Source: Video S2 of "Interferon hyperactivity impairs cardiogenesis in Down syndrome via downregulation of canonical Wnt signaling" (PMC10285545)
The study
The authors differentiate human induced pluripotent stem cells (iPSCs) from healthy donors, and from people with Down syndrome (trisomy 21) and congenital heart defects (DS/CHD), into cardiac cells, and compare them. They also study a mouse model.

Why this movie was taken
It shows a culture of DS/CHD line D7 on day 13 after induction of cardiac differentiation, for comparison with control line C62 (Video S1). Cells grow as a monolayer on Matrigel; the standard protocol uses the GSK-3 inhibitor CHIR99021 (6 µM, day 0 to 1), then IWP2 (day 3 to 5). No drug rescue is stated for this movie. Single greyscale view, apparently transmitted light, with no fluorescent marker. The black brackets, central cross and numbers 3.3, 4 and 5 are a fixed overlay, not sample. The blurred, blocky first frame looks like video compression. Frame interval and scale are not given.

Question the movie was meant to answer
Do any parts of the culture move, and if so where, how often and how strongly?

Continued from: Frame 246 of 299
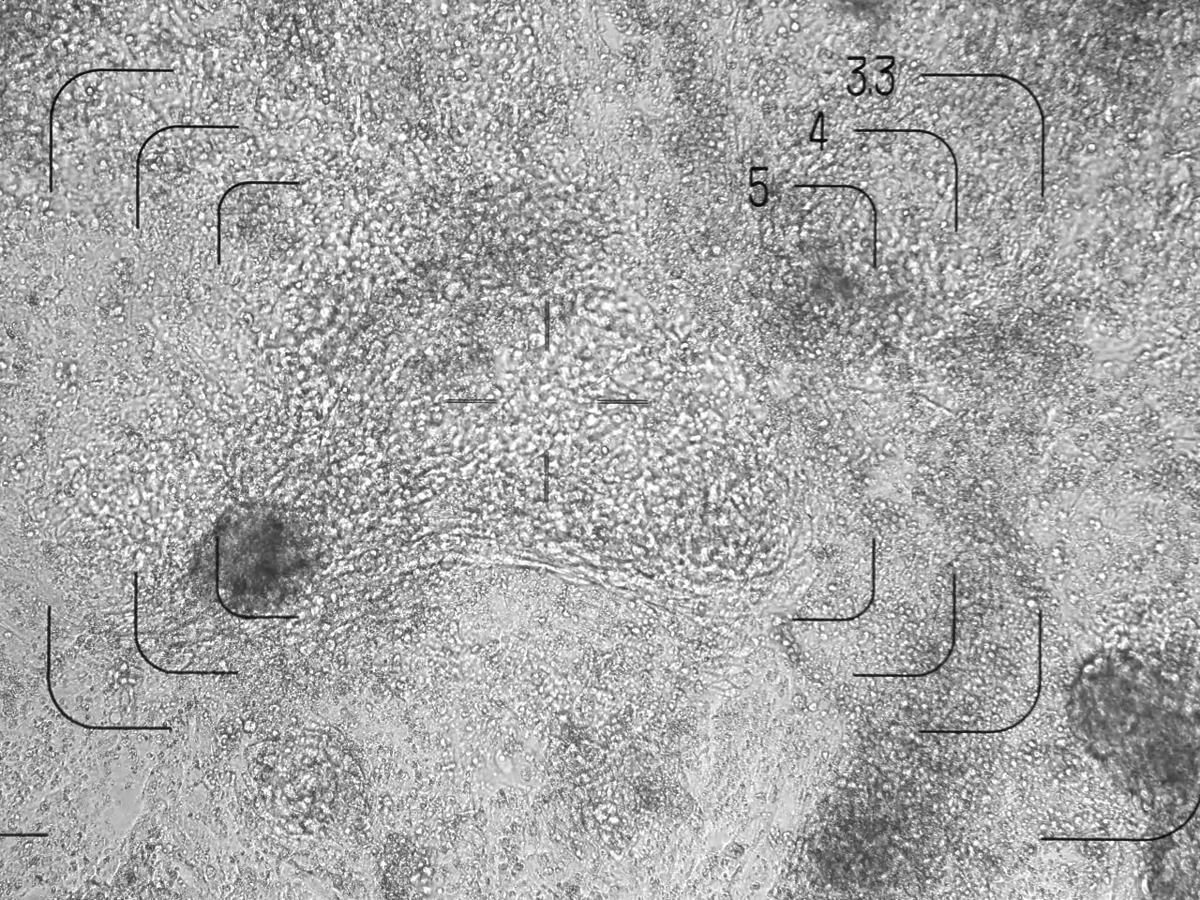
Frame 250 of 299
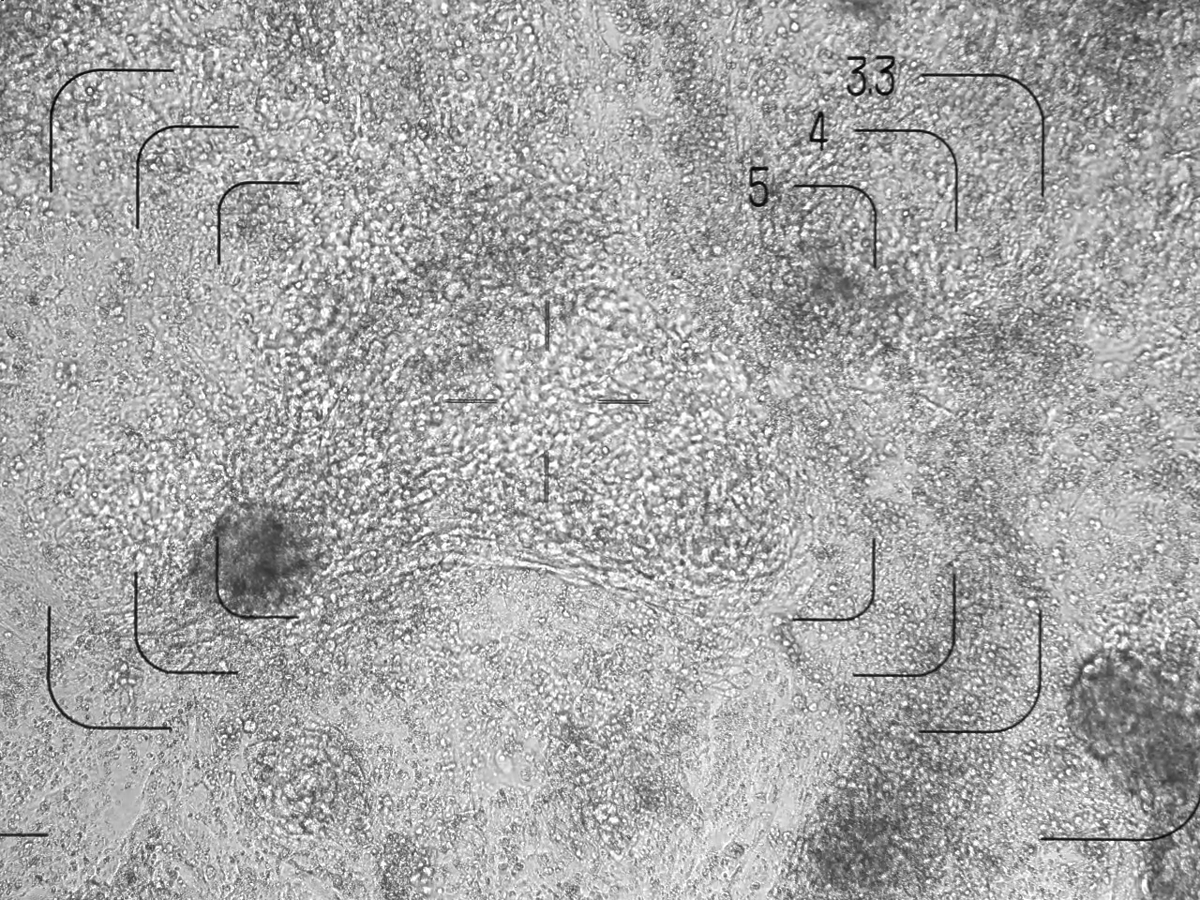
The heart muscle is in the middle of relaxing. Over these four frame steps the dense region, the ridge and the lower left aggregate slide back about half of their contracted distance or slightly more, passing the halfway point at about frame 249. Crowded cells on the left border move with the aggregate, in one shared direction away from the dense region, which is how stretched tissue recoils when the muscle holding it lets go.

The fast phase of relaxation covers most of the return in under ten frames, and is slower than shortening, which took about five. In cardiomyocytes this difference comes from rapid calcium release and slower pumping back into stores and out of the cell. The cells below the upper right dark patch are further back than the left side, in keeping with their earlier start. The mottled clump below the ridge has not let go, so whatever ends the main contraction has not ended that one.

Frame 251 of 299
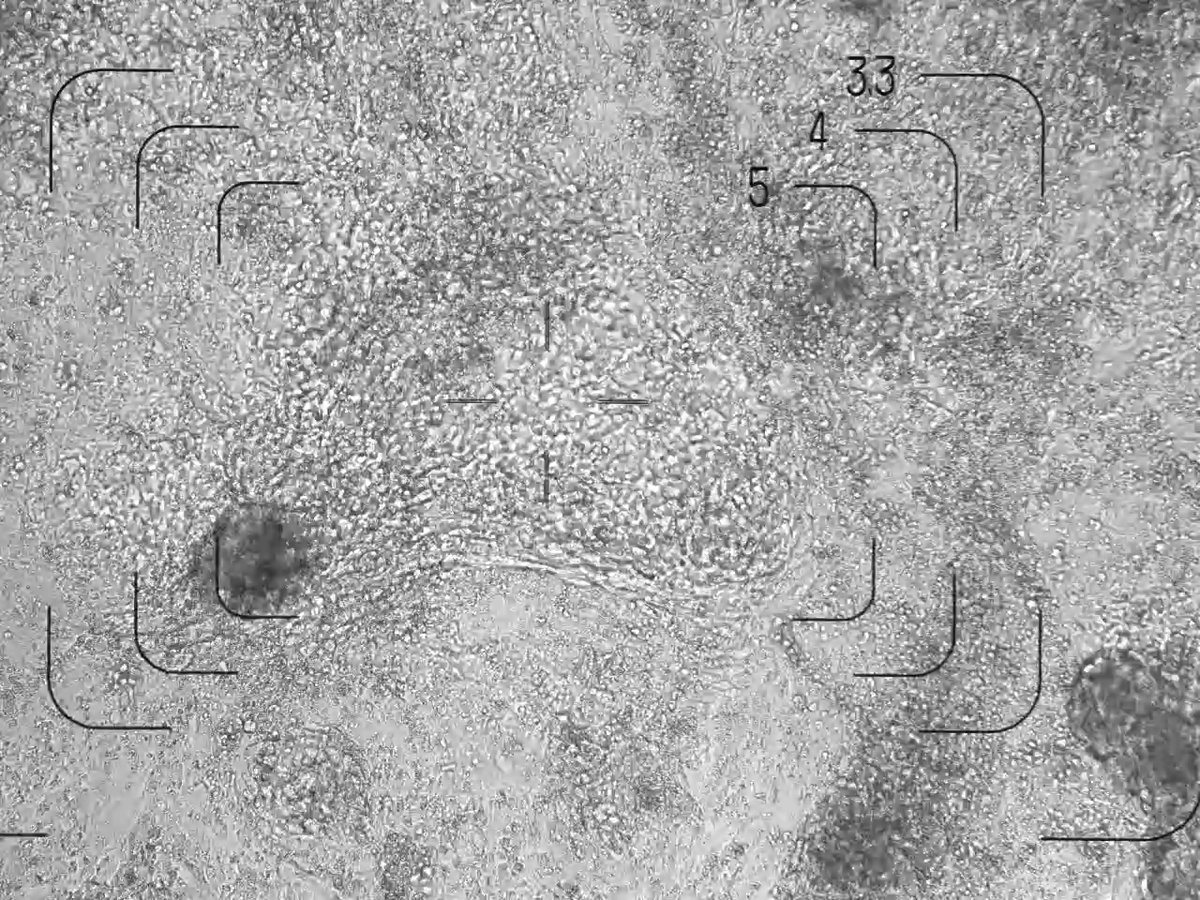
The heart muscle continues to relax, although this single step is hard to read. Fine texture drops out over thick and thin parts of the layer alike because the video's compression refreshes, so the sudden loss of small cells in the thinner layer is not detachment or death. The lower left aggregate and the dense region's right half lie slightly nearer to their resting places than a frame before, as expected late in the fast phase of relaxation, but part of that shift could come from the refresh.

The refresh does not create the beat: relaxation was under way several frames earlier, and the pull had already more than halved. What the frame can show is that the large structures stay continuous through the change, so the return to rest is one movement and not a jump between two clips.

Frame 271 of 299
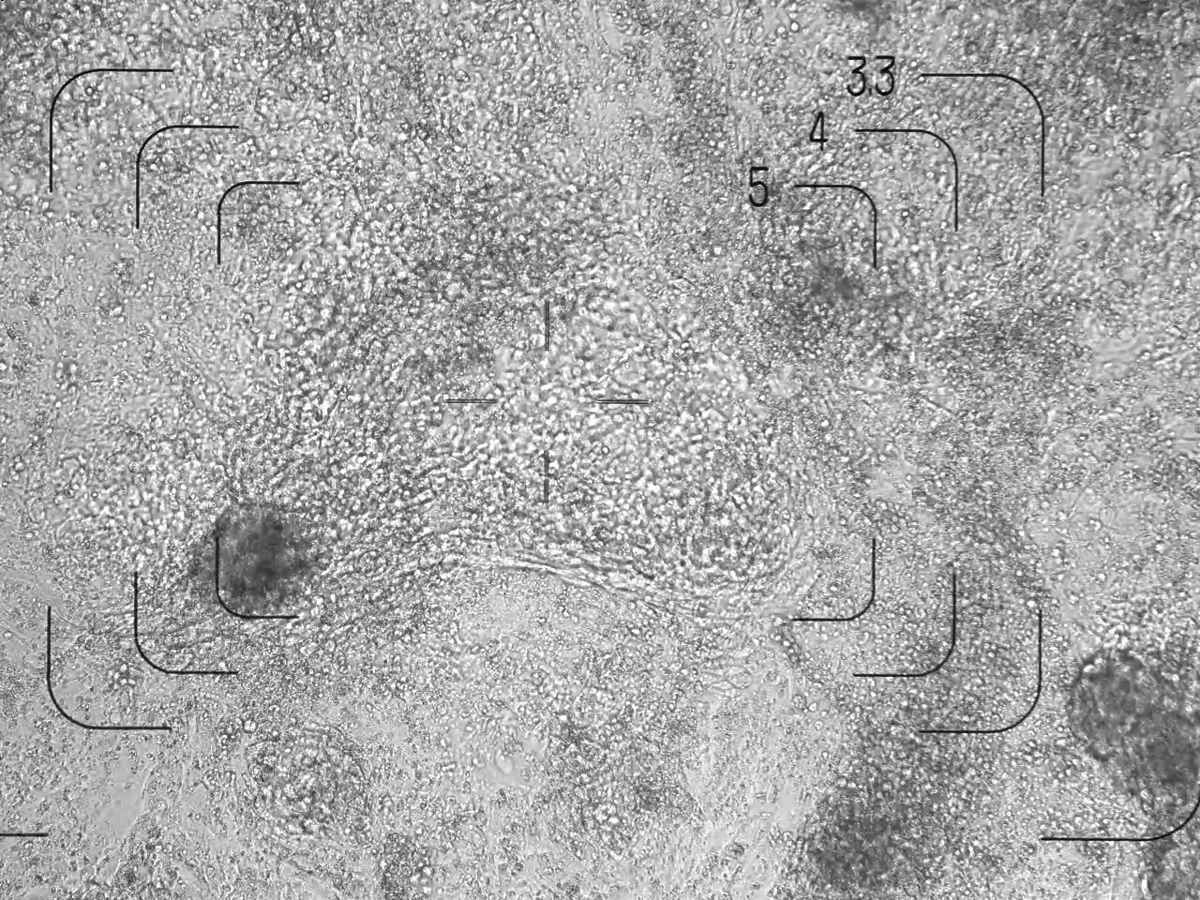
The main heart muscle finishes relaxing and rests. The crowded left border, the lower left aggregate and the ridge are back near their resting places, with a slow tail like those after the earlier beats. As detail returns, the small rounded bodies and dark clumps in the thinner layer on the left reappear close to where they were, so those cells neither detached nor died.

The mottled clump below the ridge lets go at about frame 269, after about 38 frames of contraction, the same length as its previous one. It began and ended later than the main muscle both times. Such repeatability favours muscle with its own long contraction over a chance shift in the layer. The thinner layer on the left barely moves at any stage of the beat, so the main muscle's pull fades across it, probably because its cells are anchored through Matrigel to the stiff dish.

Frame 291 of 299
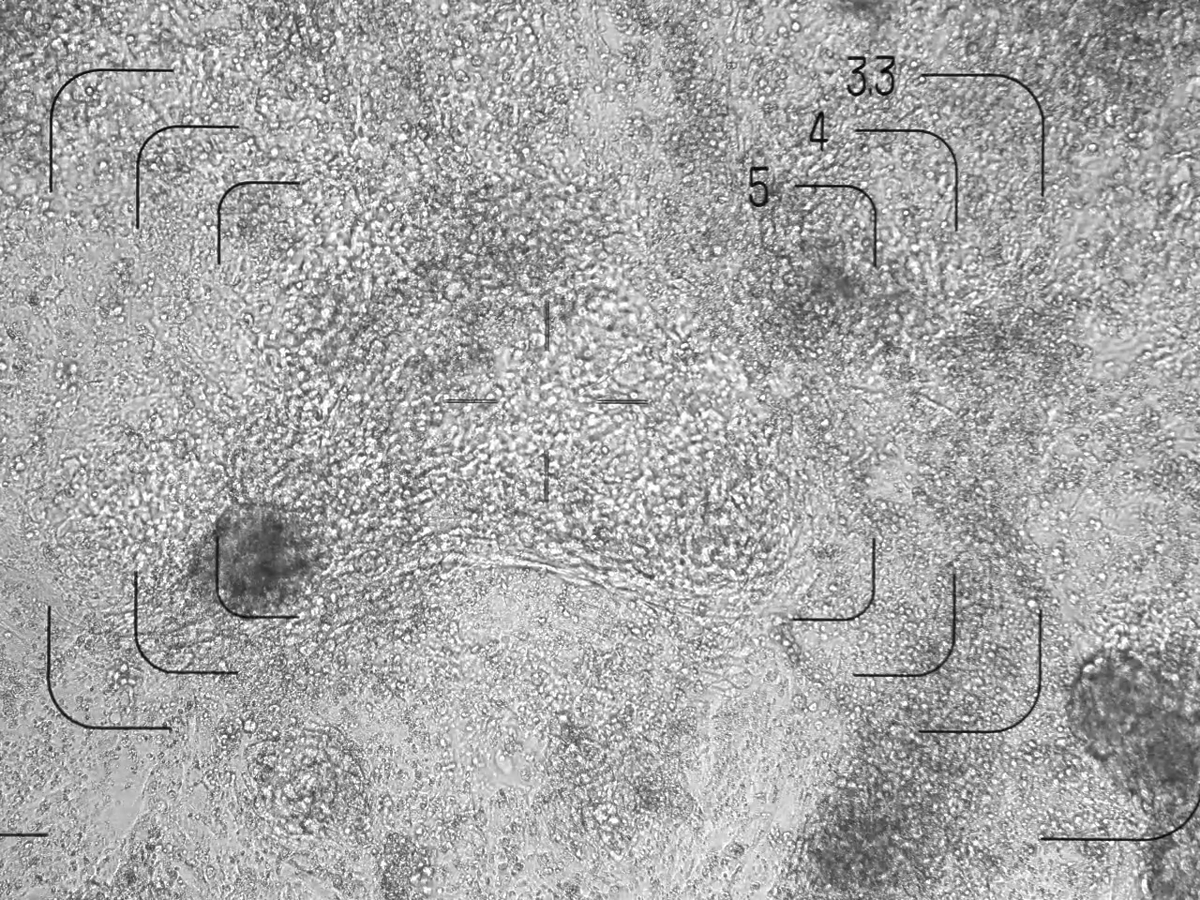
The heart muscle rests and then starts a fifth beat at about frame 289, again about 70 frames after the one before. At frame 291 the tissue is caught part-way through shortening, a little past half on average: cells below the upper right dark patch are ahead, the ridge is moving into the dense region, and the lower left aggregate is only beginning to be carried up.

Five beats have now begun, at intervals of about 70, 67, 71 and 70 frames, so D7 cells in this field have a regular spontaneous rhythm at day 13. If this is ordinary video rate, still a guess, that is about 26 beats a minute. A rhythm this steady points to one dominant pacemaker for the main muscle. The small patches in the thinner layer do not follow it beat for beat, which makes patchy coupling a better description of this culture than silence.

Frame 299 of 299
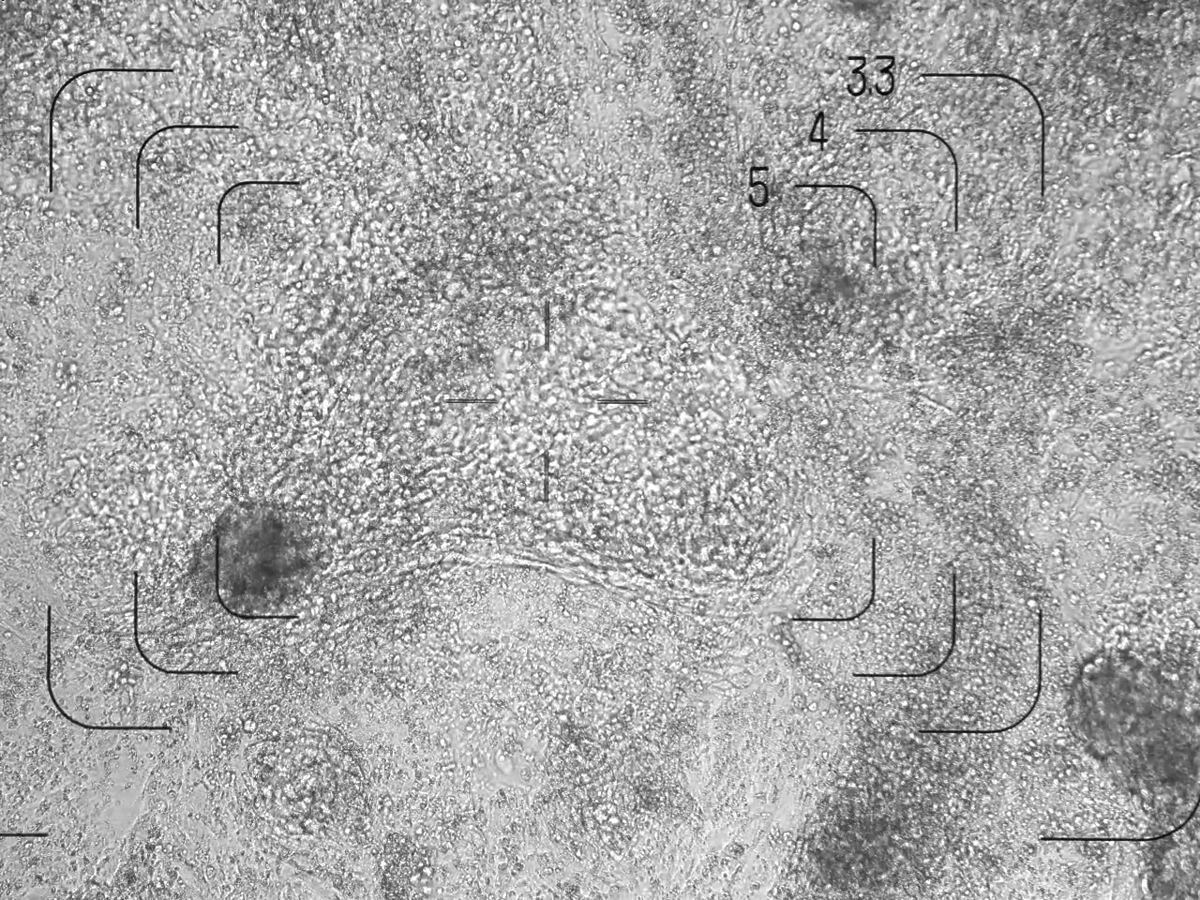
The movie ends with the heart muscle contracted. The fifth shortening is complete by about frame 294, and the dense region, the ridge strands and the lower left aggregate are then held in, as in the earlier plateaus. Its relaxation is not recorded, so the last frame should not be read as a resting state.

For the movie's question, parts of this culture do move. The dense region and its ridge, the cells around the upper right dark patch and more weakly the far lower right aggregate beat together about every 70 frames. The pull is weak, at most about a quarter to a third of a rounded cell's width, and much of the field moves very little. Each contraction lasts about 27 frames. D7 therefore made working, partly coupled heart muscle by day 13. Whether it made less muscle, weaker muscle or poorly connected muscle cannot be read from an unlabelled view, and linking any of these to trisomy 21 needs more lines and cardiac markers.

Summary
Cardiac induction turns iPSCs into cardiomyocytes that depolarise spontaneously, release calcium and shorten their sarcomeres, and gap junctions let connected cells pull together. In other lines under small-molecule monolayer protocols, beating is seen by about day 12 (PMC5016736).

This culture beats, weakly and in patches. Shortening begins at about frames 10, 80, 147, 219 and 289. Each time the ridge is drawn into the dense region, the dense region's right half moves toward its middle, cells below the upper right dark patch are pulled into it, and the lower left aggregate is carried along. Shortening takes about five frames, the contraction lasts about 27, and relaxation ends in a slow tail. The upper right side leads and the left follows one to two frames later, in the same order from beat to beat, so excitation probably spreads from that side. The strip between the patch and the dense region is stretched, so it is probably passive. The bottom of the field does not join this rhythm, but two small patches there contract on their own timing. Frame 251 is a compression refresh during relaxation, not an event in the cells. The movie ends during the fifth contraction.

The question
Yes, parts of the culture move. Where: the dense region and ridge, the cells around the upper right dark patch, parts of the upper edge and, weakly, the far lower right aggregate. How often: every 67 to 71 frames, about 26 beats a minute if this is ordinary video rate, a guess. How strongly: at most about a quarter to a third of a rounded cell's width, with half of the field moving less than about a fifteenth of one. In the movie taken to be control C62, identified by file order, nearly the whole field moves, typically about seven times as far, at a similar interval of about 56 to 71 frames and with shorter contractions. These movies therefore differ in the extent and strength of beating more than in its rate. One field per line cannot show that trisomy 21 is the cause, and movement does not report how many cells are cardiomyocytes.

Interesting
1. A mottled clump in the thinner layer below the ridge contracts only at about frames 89 to 129 and 229 to 269, each time starting nine or ten frames after a main beat and skipping the one between. It may be a poorly coupled island answering every second excitation, or a separate slow pacemaker. The timing is clear, but two events cannot decide the cause. Longer calcium imaging with pacing of the main muscle, plus connexin 43 staining, would test it.

2. The rounded, whorl-like group below the lower left aggregate contracts once, at about frames 101 to 167, while the layer around it stays still. This fits a small isolated group of cardiomyocytes with a very long contraction, but one event is weak evidence and the cells are unlabelled. Troponin T staining and calcium imaging of the same group would settle it.

3. The main contraction stays near its peak for about 20 frames, and is longer than in the presumed control movie. Slow calcium removal, a long action potential or cooling could each do this; in other iPSC-derived cardiomyocytes cooling lowers the beating rate (PMC10098744). The long plateau is clear, its cause a guess. Simultaneous voltage and calcium imaging at controlled temperature in both lines would separate these.

